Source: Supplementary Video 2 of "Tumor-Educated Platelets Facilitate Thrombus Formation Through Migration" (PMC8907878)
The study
The authors isolate platelets from C57BL/6 mice carrying subcutaneous B16-F10 melanoma ("tumor-educated platelets", TEPs) and from wild-type mice, and film their behaviour on glass coverslips in buffer or plasma. They also sequence platelet RNA.

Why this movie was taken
It is the TEP movie in pH 7.4 Tyrode's buffer; Supplementary Video 1 is the wild-type counterpart. The mix contains ADP (4 µM), U46619 (2 µM, a thromboxane A2 mimetic), calcium, casein and human fibrinogen. Single panel, greyscale; no fluorescent marker is mentioned, and it looks like transmitted light (imaging mode not stated). Coloured lines are tracks of individual platelets; the colours only tell tracks apart. The paper calls two or more platelets in contact a "clot". The printed clock runs from 00:00:00 to 00:04:00 over 241 frames, about 1 s per frame if it is h:min:s (format not stated). No scale bar is visible in the frames supplied.

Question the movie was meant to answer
How do platelets from tumour-bearing mice behave on this substrate in buffer, do they change position, and how do they interact with one another?

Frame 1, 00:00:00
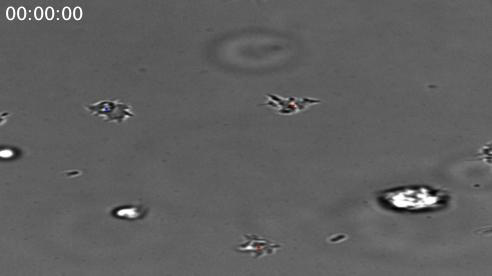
The system is a sparse set of platelets from melanoma-bearing mice, meeting a fibrinogen and casein substrate while two agonists push them to activate. ADP acts through P2Y1 and P2Y12, and U46619 through the thromboxane receptor. From other work, these signals raise calcium, drive Rho-family GTPases to rebuild the actin cortex, and switch integrin αIIbβ3 to its high-affinity form. That integrin grips fibrinogen on the glass, and soluble fibrinogen can bridge it between neighbouring platelets. On a partly passivated surface, actomyosin pulling on loosely held fibrinogen can also let platelets migrate. The movie therefore tests whether these cells stay put, crawl or join into clots.

Activation is already under way when the clock starts. Three tracked platelets, and another at the field's edge, have lost the resting disc shape and put out many spiky, filopodia-like projections around thin bodies, so they have probably adhered and begun spreading. The tracked cells are well separated, with no contact between them yet. All shapes look stretched along one axis, so elongation alone is not evidence of polarity. The thick, highly refractile bodies are less flattened; the largest, with a lumpy interior, could be a compact aggregate or a contaminating cell. One frame cannot show movement.

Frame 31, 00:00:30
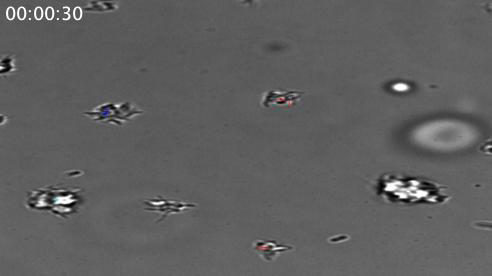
Platelets are still being recruited from suspension, and those already attached keep rebuilding their edges. A small refractile platelet, or tiny cluster, drifts near the glass, stops and is spiky by 10 s; by 30 s long projections radiate from a thin body. That speed fits integrin capture followed by actin-driven filopodia, though the molecules are not visible here.

A multi-lobed aggregate arrives by 10 s, slides a short way and settles, its rim becoming ragged. It came in already assembled, so this is capture of a clot, not clot growth on the glass. The large body across the field also resolves into lumps with fine edge spikes, making a platelet aggregate likelier than a contaminating cell.

The three original tracked platelets repeatedly extend and withdraw projections, with no contact between them. Fixed debris rules out stage drift, but their shifts are less than a cell length. Reshaping around anchored contacts explains this as well as crawling does.

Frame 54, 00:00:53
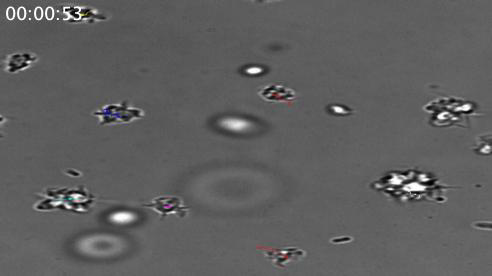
Capture and flattening now dominate, and one platelet gives the first good sign of crawling. A second preformed aggregate settles from suspension: defocused at 30 s, it is near the glass by 34 s and bristles with filopodia by 46 s, its compact mass loosening into lobes. The aggregate nearest the newest spiky platelet also spreads and loses thickness. This fits integrin anchorage plus actin-driven spreading, probably not clot growth, since no single platelets visibly join.

The large aggregate holds its place but probes: a knob on a thin stalk extends around 42–45 s, then draws back, as actomyosin pulling would produce.

The lowest tracked platelet flattens into a smooth, sheet-like edge around 42–45 s, then shifts about half a cell length that way. This favours lamellipodial crawling over reshaping alone, though tracks elsewhere stay short. The newest platelet swaps long projections for a compact, spiky body.

One fine process reaches toward that platelet from the adjacent aggregate, but contact is unresolved. A floating body passes another platelet without sticking, probably above it.

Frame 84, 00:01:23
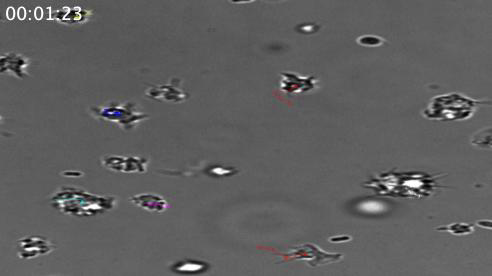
Several tracked platelets are now crawling. The lowest keeps moving away from its starting point behind a broad, thin sheet, with spiky processes at the rear, as expected of actin-driven lamellipodial advance with myosin pulling up the rear. The upper tracked platelet shifts by about half a cell length, while the one between them and the left-hand aggregate heads the opposite way to the lowest. These differing directions argue against flow; one tracked platelet reshapes almost in place, so motility varies.

That aggregate and the neighbouring platelet draw closer, but a gap remains. The aggregate's fine process lengthens, stops short of the platelet, then swings aside and withdraws, so no bridge is visible. A floating body overlaps the aggregate at 58 s, and a bright lump is there from 63 s: probable clot growth by capture from suspension.

Other floating bodies attach and become spiky within about 5 s, consistent with platelets already activated in suspension. The upper right aggregate flattens further.

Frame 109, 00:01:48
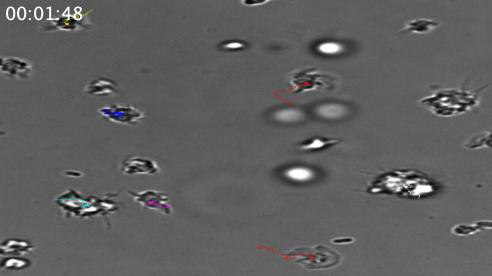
The two most thoroughly flattened platelets have moved from spiky crawling to sheet-like spreading. The lowest becomes a broad, thin disc with curved ridges around a granular centre by 1:44–1:48, while its forward travel slows. The upper one fans out a thin, arc-marked lamella between 1:40 and 1:48. This fits Rac-driven, Arp2/3-branched actin replacing filopodia, probably with a switch from polarised to more all-round protrusion.

Crawling continues elsewhere: two untracked platelets at left move steadily, by about a third to half a cell length, in opposite directions. The neighbour above the stationary left tracked platelet instead seems to lift, swing back and then jump leftward, so that is probably weak or breaking adhesion rather than crawling.

Contact does not guarantee capture. A spiky floating body abuts the platelet beside the left aggregate at 1:31 but has left by 1:36, and the gap to the aggregate remains. A smooth arrival at upper right stays put from 1:27 and is spiky by 1:48. The large aggregate holds its place and sends out long, straight filopodia.

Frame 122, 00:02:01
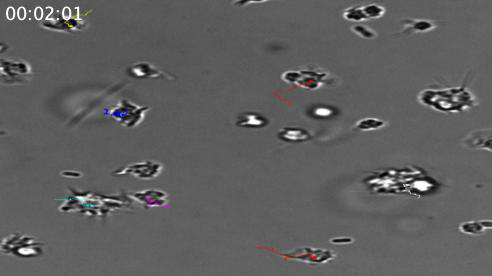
Sheet-like spreading proves reversible. The lowest tracked platelet loses its broad lamella stepwise and by 1:59–2:01 is a narrow, high-contrast, lumpy body that has hardly advanced. The upper one loses most of its arc-marked fan from about 1:52 and bulges a rounded lobe on the opposite side by 1:59. So the all-round spreading I suggested earlier was transient. Probably branched-actin protrusion weakened while myosin II contraction pulled the edge in from loosely held fibrinogen, though loss of integrin grip would look similar.

The left aggregate stretches toward its neighbour, which compacts, and the gap essentially closes by 2:01. This is a likely first contact, but whether integrin–fibrinogen bridges hold is untested.

The unstable platelet above the stationary left one is a refractile, two-lobed body by 1:50 and wanders off, supporting weak adhesion. A small arrival right of centre instead stays put from 1:54, while a two-lobed body at upper right keeps shifting. The large aggregate remains anchored, but a tall, refractile lobe that lay inside it at 1:23 now sits at its right edge, so its members are probably rearranging.

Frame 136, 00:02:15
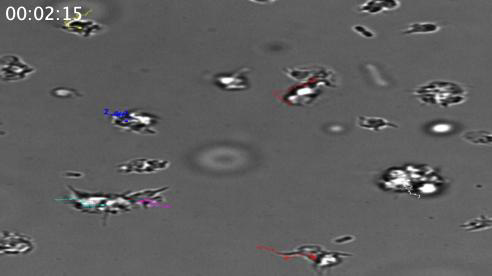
Clot growth by capture from suspension is now clear, with tracked platelets acting as the seeds. Two floating bodies pair up by 2:03, reach the glass below the upper tracked platelet, turn spiky by 2:10 and abut it by 2:15. A refractile body arrives at the left tracked platelet at 2:06 and stays as part of a longer, lumpy body; another joins the lowest at 2:10–2:13, and that platelet then extends long, thin processes. Fibrinogen bridging activated αIIbβ3 on both partners probably explains this, though attachment in the last seconds remains provisional.

The left aggregate and its neighbour stay joined throughout and draw into one continuous, spiky body by 2:15, supporting the first contact as adhesive. The wandering two-lobed body passes the left tracked platelet at 2:04 without sticking, drifts on, then settles and roughens by 2:10.

The large aggregate becomes rounder as its left edge draws in, possibly actomyosin compaction, while its refractile lobe bulges past the opposite edge from about 2:07. No floating body is seen to bring it, so this is probably a loosely held member pushed or pulled outward, not a capture. The small platelet right of centre stays put while protruding from alternating ends.

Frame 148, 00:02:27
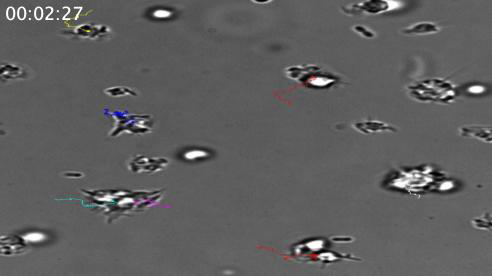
Clots now contract as well as grow, which suggests that some contacts carry force. The joined left aggregate and neighbour shorten by about a fifth, mainly as the aggregate's far end draws inward. In other work, platelet myosin II pulls on actin coupled through αIIbβ3 to fibrinogen, and that probably explains this compaction; weakened grip at that end would help.

The pair captured by the upper tracked platelet stays attached, so that provisional contact held. It swings beneath the platelet to the opposite side and compacts into one refractile lump, while the flat part shrinks. The left tracked platelet loses its bright lumps and becomes flatter and star-shaped, so its captured partner has either spread or left.

Settling remains reversible: the spiky body between these two lifts off by 2:17, smooth and refractile, and drifts away. If this was the two-lobed body, its settling was temporary. New bodies touch the lowest platelet and the lower-left aggregate by 2:27, but capture is unproven.

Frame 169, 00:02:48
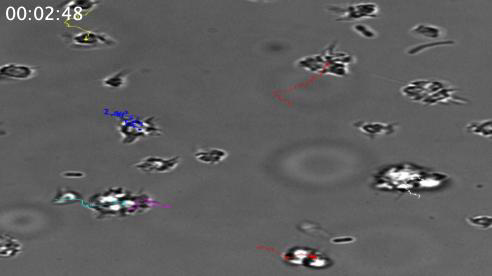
Captured platelets are being built into clots, while other contacts fail. The body that met the lowest platelet at 2:27 stays: it settles against it and, with the earlier partner, makes two compact, refractile lobes side by side by 2:41. This clot has therefore gained a second captured member, probably through αIIbβ3–fibrinogen bridges. Its long processes are gone by then, and myosin II contraction or weaker substrate grip could explain the rounding.

The partner lump on the upper tracked platelet swings out beside it by 2:34, brightens again at 2:40–2:42 and by 2:48 forms part of one flatter, spiky cluster whose track has lengthened. That fits actin-driven spreading after capture. The lobe bulging from the large aggregate swings around its edge and lies flush against it by 2:48. The joined left aggregate shortens a little further and becomes rounder.

The body touching the lower-left aggregate has left by 2:38. Probably the same platelet, now spiky, comes close to the joined left aggregate at 2:40 and then lies apart from it, so neither encounter held. The floating body above the left aggregate, by contrast, is on the glass and spiky by 2:30, and stays.

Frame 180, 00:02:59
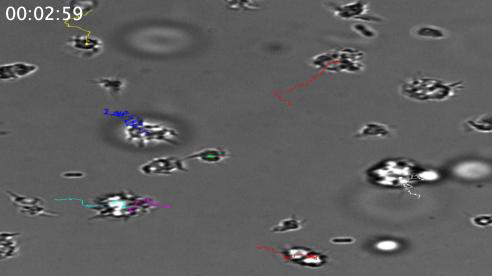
Adhesion is selective: some platelets stay locked into clots while others reach out or let go. The large aggregate's protruding lobe stays joined, but instead of flattening it rounds into a smooth, bright form and sits on a narrower neck by 2:59. αIIbβ3–fibrinogen bridges probably hold it without pulling it back into the mass. Another floating body is alongside by then, with contact unproven.

The platelet beside the joined left aggregate never closes its gap, and meets a refractile body at 2:52. By 2:59 a longer, spiky, lobed body, possibly both together, lies farther away. The abrupt shift suggests weak grip on the glass rather than crawling.

A faint arrival above the lowest clot is spiky by 2:50 and stays, while that clot remains compact. The newly tracked platelet near the centre points a fine process toward the left tracked platelet at 2:53, then from 2:55 reaches a longer one toward the nearer neighbour below it. That tip nearly meets the neighbour by 2:59, as a filopodium sampling different directions would.

The left tracked platelet lengthens, but its sudden brightness could be a body floating above it, so capture is unresolved.

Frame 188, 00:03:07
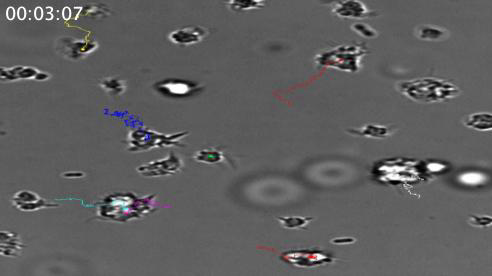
A close approach between platelets again fails to become a bond. The platelet near the centre holds its long process against or beside its left neighbour at 3:00, but it has pulled back by 3:02. By 3:06 it sends fine processes out on the opposite side. Actomyosin retraction probably won before enough αIIbβ3–fibrinogen bridges formed.

The left tracked platelet's brightness leaves with a floating body by 3:02, so that was overlap, not capture. The platelet itself is flat and triangular, and extends a forked process by 3:06.

Recruitment continues: a two-lobed body sinks to the glass above it, turning from refractile at 3:04 to spiky at 3:06, as expected of already activated platelets. A second remains refractile at 3:07.

The large aggregate keeps its protruding lobe, while the floating body beyond it stays separate. The joined left aggregate loses refractility by 3:07, so it may be flattening after its contraction. The upper left tracked platelet spreads a thin sheet by 3:06.

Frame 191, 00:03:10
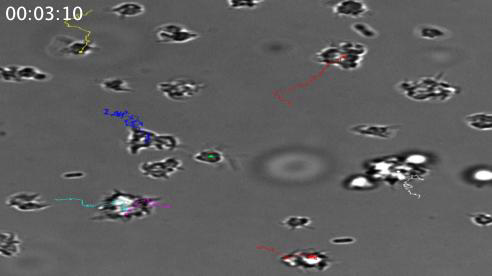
Suspended platelets keep feeding the glass, and settling turns quickly into spreading. The refractile body above the left tracked platelet changes between 3:07 and 3:08 into a broad, lumpy, spiky patch and stays put through 3:10. That is too fast to build filopodia from a resting disc, so it probably arrived as an already activated small aggregate, with much of the change being its descent into focus. In other work on fibrinogen, platelets also carry filopodia before they become immobile on the surface (PMC7281675).

At the large aggregate, a floating body comes into focus at 3:09 still separate, then abuts the lower left edge by 3:10. One second of contact does not prove capture. The aggregate's protruding lobe remains joined but swings up and inward along the rim, as a flexible link would allow; actomyosin pulling might contribute. The aggregate's outline loosens, while the body to its right stays separate.

The upper left tracked platelet widens its thin sheet, probably by branched-actin protrusion, and the left one draws its forked process into a blunt lobe. The joined left aggregate keeps a refractile centre, weakening my suggestion that it was flattening.

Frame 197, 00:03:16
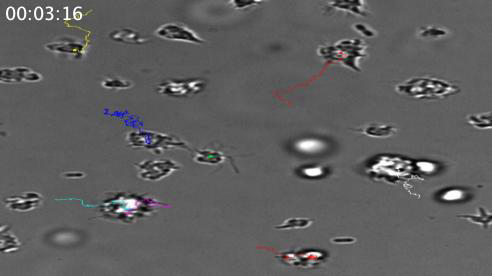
Contact again proves insufficient for capture, while two attached platelets reach toward a bond. The floating body at the large aggregate's lower left is already separate at 3:11 and then drifts off, so too few αIIbβ3–fibrinogen bridges probably formed. The aggregate's own lobe stays tethered, swinging down to the right side, while the aggregate rounds up from 3:12, consistent with actomyosin compaction.

The left tracked platelet's body tapers toward the platelet near the centre from about 3:12, and a fine process spans most of the gap through 3:16. This approach lasts longer than the last, but firm contact is unresolved. The central platelet also radiates long filopodia.

The upper left tracked platelet's thin sheet gives way to a few straight, parallel processes by 3:12–3:14, and its body then edges into the area they cover. Protrusion followed by slight forward movement fits crawling, but the sheet itself did not last. Its right-hand neighbour turns refractile and shifts before looking flatter again, suggesting weak adhesion. The recently landed patch also rounds up at 3:12 and re-extends by 3:16, so its settling was not a one-way spread.

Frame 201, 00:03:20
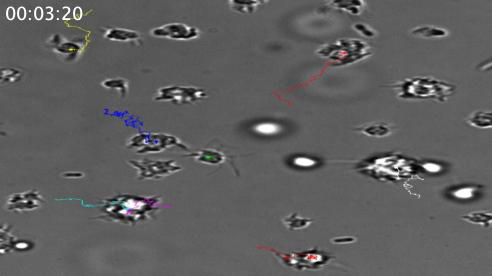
Some clots relax from their rounded state and spread again, so contraction here is reversible. The recently landed patch flattens, and the upper tracked cluster draws in its pointed tail while broadening. The lowest clot spreads only in part: one lobe stays refractile, while the other has dimmed and fine spikes stand out from the rim by 3:20. Probably actin protrusion and renewed integrin grip are starting to win over myosin II tension.

The large aggregate keeps its protruding lobe, and from 3:18 a fine, straight thread runs from its opposite side toward a refractile body that hovers nearby. This could be a membrane tether left by the failed contact, or simply a filopodium reaching that way.

The left tracked platelet's process appears to meet the central platelet at 3:17, but it parts and folds back at 3:18, and the central platelet then reaches toward it. Their tips almost meet at 3:20, so this contact was brief and no firm bond is visible.

The upper left tracked platelet's thin processes give way to separate lobes while its body edges slightly forward. A floating body meets the lower-left aggregate at 3:20; capture is unproven.

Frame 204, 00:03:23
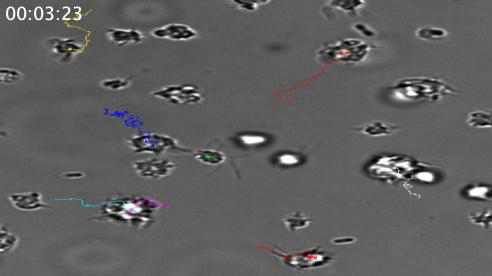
A failed bond at the large aggregate now comes fully apart. The fine thread no longer spans the gap at 3:21, and by 3:22 a thread trails from the floating body on the side facing the aggregate as that body moves farther away. The thread therefore probably belonged to, or stayed with, the floating platelet and let go at the aggregate's end. This fits a membrane tether or filopodium held by too few αIIbβ3–fibrinogen bridges, and makes a filopodium sent out by the aggregate less likely. The aggregate then loses its spikes on that side and rounds up by 3:23, consistent with cortical contraction, while its protruding lobe stays joined.

The body touching the lower-left aggregate is leaving by 3:21, so that contact failed too. Another descends beside the upper right aggregate and overlaps its edge by 3:23, with capture unproven.

The left tracked platelet keeps its process pointed at the central platelet, narrowing the gap to almost nothing, but no pulling shows a bond.

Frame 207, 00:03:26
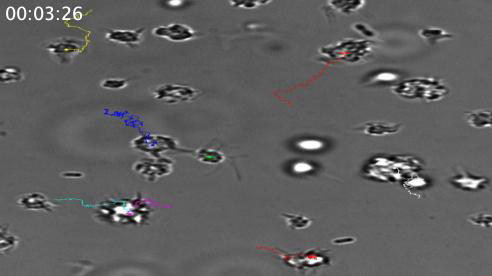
Loose contacts keep letting platelets go, and one floating platelet leaves and returns within seconds. The body overlapping the upper right aggregate has parted from it by 3:24, when fine processes from the aggregate's edge point toward it. It moves farther off at 3:25 and lies against the aggregate's upper edge again by 3:26. A thin tether pulling it back is possible, but no continuous link is visible, so chance drift also fits. The aggregate meanwhile loses its pointed far end and shortens, consistent with actomyosin retraction.

The thread on the body that left the large aggregate swings from one side to another as that body dips into focus and lifts again, supporting a structure the floating platelet carries. It approaches a second floating body without clearly joining it.

The refractile body beyond the large aggregate becomes star-shaped at 3:26, so it has probably just reached the glass. The large aggregate's own lobe stays joined, tucking lower.

The left tracked platelet's process still meets or overlaps the central platelet, making a bond likelier, and the patch below now touches the left platelet.

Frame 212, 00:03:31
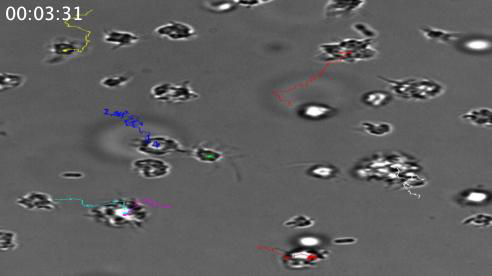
The large aggregate now spreads and draws its protruding lobe back into its outline. From 3:28 the compact mass loosens into a broader, spiky one, while the lobe loses its bright rounded form; by 3:31 it is a ragged part of the rim. After more than a minute on a flexible link, this fits renewed actin protrusion and more αIIbβ3–fibrinogen contacts, though some dimming could reflect the lobe sinking toward the glass, and it may not be fully merged.

The floating platelet with the thread returns, bearing long, fine processes on both sides. At 3:30 they reach the aggregate's edge, but the body stands clear at 3:31, so even filopodial contact does not secure it. The body beyond the aggregate is refractile and drifting again by 3:28; its landing was transient at best.

The floater at the upper right aggregate touches it at 3:27 but is apart by 3:28, and the aggregate extends a pointed process from 3:29 without catching it. The lowest clot withdraws its long processes and rounds up, reversing its partial spreading; a floater beside it is not yet captured. The left and central platelets stay linked by the process, making a bond likelier.

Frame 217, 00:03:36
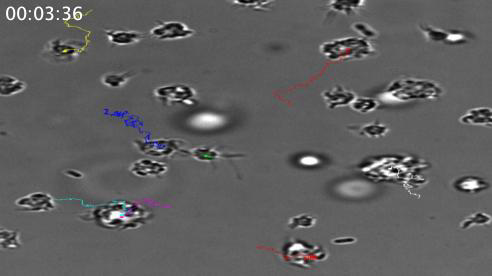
A new two-platelet contact forms, the smallest "clot" by the paper's definition. Two floating platelets near the upper right aggregate are still refractile at 3:33, turn flat and spiky at 3:34, then close up until their edges touch at 3:36. That conversion within a second again points to cells activated before landing, with part of it being descent into focus. Whether αIIbβ3–fibrinogen bridges will hold the pair is untested.

The thread-bearing platelet dips into focus at 3:33 with fine processes on both sides, lifts off again and remains unattached by 3:36, so the large aggregate still has not secured it. That aggregate draws into a denser oval after 3:33, probably by actomyosin tension, with its former lobe still at the rim. The floater beside the lowest clot has left by 3:32.

The left and central platelets keep their processes in apparent contact while the central one extends a straight process on its far side. At upper left, two untracked platelets narrow their gap after nearly meeting by fine processes at 3:33. Floaters reaching the upper right aggregate and the spiky platelet above it are unproven captures.

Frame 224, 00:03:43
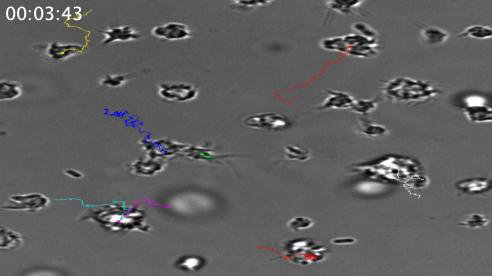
The bond between the left and central platelets now strengthens, and a three-part clot takes shape. From about 3:40 the thin link between them becomes a lumpy, nearly continuous stretch, and the left platelet presses against the patch below. The left platelet also shifts toward its partner, so actomyosin is probably drawing them together through αIIbβ3–fibrinogen contacts, although protrusion into the gap could look similar.

The new pair near the upper right aggregate stays joined throughout, its members overlapping with spiky edges by 3:43, so that contact was adhesive. The small platelet below reaches a process up to within a narrow gap of the pair at 3:43. The aggregate's own floater passes beneath it to the far side at 3:38 and is clear by 3:39, another failed capture; the aggregate then flattens with short spikes all round.

The thread-bearing platelet lifts off once more at 3:38, then remains near the glass from 3:39. Its fine processes change direction by 3:43, so its grip is probably still loose. A floater above it resolves into an elongated, lumpy body at 3:42, probably another preformed aggregate. The large aggregate tapers to a point on the side away from its former lobe.

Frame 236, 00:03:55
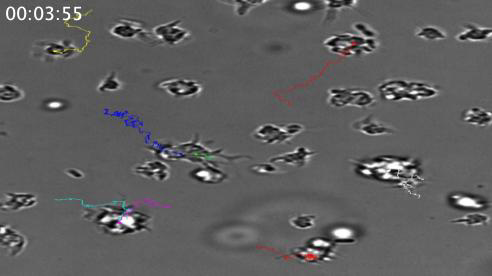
Adhesion strengthens in some platelets and fails in others. The thread-bearing platelet stays on the glass throughout and broadens into a ragged, spiky body by 3:55, so its grip has probably improved. The lumpy body above it also settles, becoming two-lobed and fixed in place. The left and central platelets merge into one continuous, spiny body, as expected if αIIbβ3–fibrinogen contacts are multiplying between them. The patch below draws away, however, so the three-part clot was short-lived. A two-lobed floater descends beside the central platelet at 3:53, with capture unproven.

The new pair near the upper right aggregate compacts into a single two-lobed body, while the small platelet below reaches a process almost to it at 3:54 and withdraws it. The aggregate extends a point until 3:49 and then retracts it, consistent with actomyosin pulling.

The large aggregate's lobe stands out again at its rim from 3:49 to 3:53, so it had not fully merged. The floater beneath has probably left by 3:49.

The lowest clot raises a refractile lobe, suggesting weak substrate grip. At the far right, a platelet with long filopodia at 3:53 is probably the one refractile again at 3:55.

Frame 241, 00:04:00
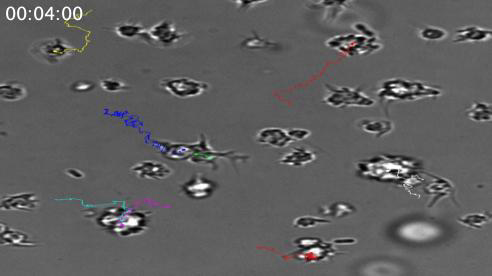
Capture from suspension is still under way as the movie ends. The refractile body at far right, probably the platelet that showed long filopodia at 3:53, drifts toward the large aggregate, turns spiky at 3:59 and has fine processes at or near its edge by 4:00. Those filopodia were probably carried in ready-made and revealed by its descent; capture is unproven. Another platelet flattens at the top by 4:00.

The two-lobed floater parts from the central platelet by 3:58, so that contact failed. A body landing above the lowest clot nearly joins its small neighbour by a process at 3:59, but stands apart at 4:00. Attached cells also keep probing each other: the two untracked upper left platelets meet by broad processes from about 3:57, and the upper right aggregate sends a long, thin process almost to the small platelet below it at 3:59–4:00. The left and central platelets stay joined, and the pair near the upper right aggregate remains one spiky body, consistent with lasting αIIbβ3–fibrinogen bonds.

Over four minutes, these platelets crawled, probed and built clots through many failed contacts and a few durable ones. Whether tumour exposure changed this needs the wild-type movie.

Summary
ADP and U46619 activate these platelets through P2Y and thromboxane receptors. From other work, this rebuilds actin and switches on αIIbβ3, which grips fibrinogen on the glass and between cells; none of these molecules is visible here. At 0:00 a few spiky platelets are already attached. Recruitment from suspension then fills the field, bringing single platelets and preformed aggregates. By about 1:23 several tracked platelets crawl in different directions, and by 1:48 two spread into broad sheets, which they lose by 2:01. The left aggregate and its neighbour meet at about 2:01, then draw into one compact clot. The upper and lowest tracked platelets capture floating partners at about 2:10–2:15, and the lowest keeps another that lands at 2:27. Many later contacts fail, but the left and central platelets bridge from about 3:26 and are continuous by 3:55. Over four minutes, adhesion, actin protrusion and probable myosin II contraction compete repeatedly, so platelets and clots spread, round up and respread.

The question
In buffer, these platelets attach, extend filopodia and sheets, and many change position. The upper and left tracked platelets end roughly two to three platelet widths from their starting points (0:00, 4:00), allowing for the stretched image, while the large aggregate shifts little. Opposing directions argue against flow, though capturing or losing partners can also shift a track. Platelets probe one another, and clots form both by attached cells drawing together (2:01, 3:07; 3:26, 4:00) and by capture from suspension, alongside many failed contacts. The movie answers clearly that they move and interact, but only partly how: crawling, weak adhesion and clot contraction are not fully separable. The wild-type counterpart also shows crawling, broad sheets and attached neighbours joining, so none of these is unique to the tumour-bearing mice. One field of each, at different cell density, cannot show whether tumour exposure changed their rate.

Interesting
1. Attached neighbours converge. The two left tracks meet in one clot by 3:07, and the left platelet shifts toward its process-linked partner from 3:26 to 4:00. Filopodial bridges may transmit pulling force. Moderate confidence; chance encounters are possible. Compare tracks with randomised ones, add blebbistatin or αIIbβ3 blockade, and measure substrate traction.

2. Spreading is reversible. Broad sheets collapse by 2:01, and the lowest clot rounds by 2:41, partly flattens by 3:20 and rounds again by 3:31. Protrusion and contraction may alternate on weakly held fibrinogen; in other work, fibrinogen gives full lamellipodial spreading in only a fraction of platelets (PMC7281675). High confidence in the reversal, low in the mechanism. Image actin and myosin while varying fibrinogen density and inhibiting Rac or myosin II.

3. Contact often fails despite two agonists. A floating platelet carries away a thread after leaving the large aggregate (3:21–3:23), whereas the lowest clot keeps partners that landed at 2:10 and 2:27. Even inside the large aggregate, one lobe works outward to the edge by 2:07 and swings on a flexible link, yet never leaves. Bond number or αIIbβ3 activation may vary between cells; ADP-induced integrin activation is known to be reversible (PMC9604507). Fairly confident about the failures, less about the cause. Label membrane and activated integrin, and measure contact lifetimes across fibrinogen doses.

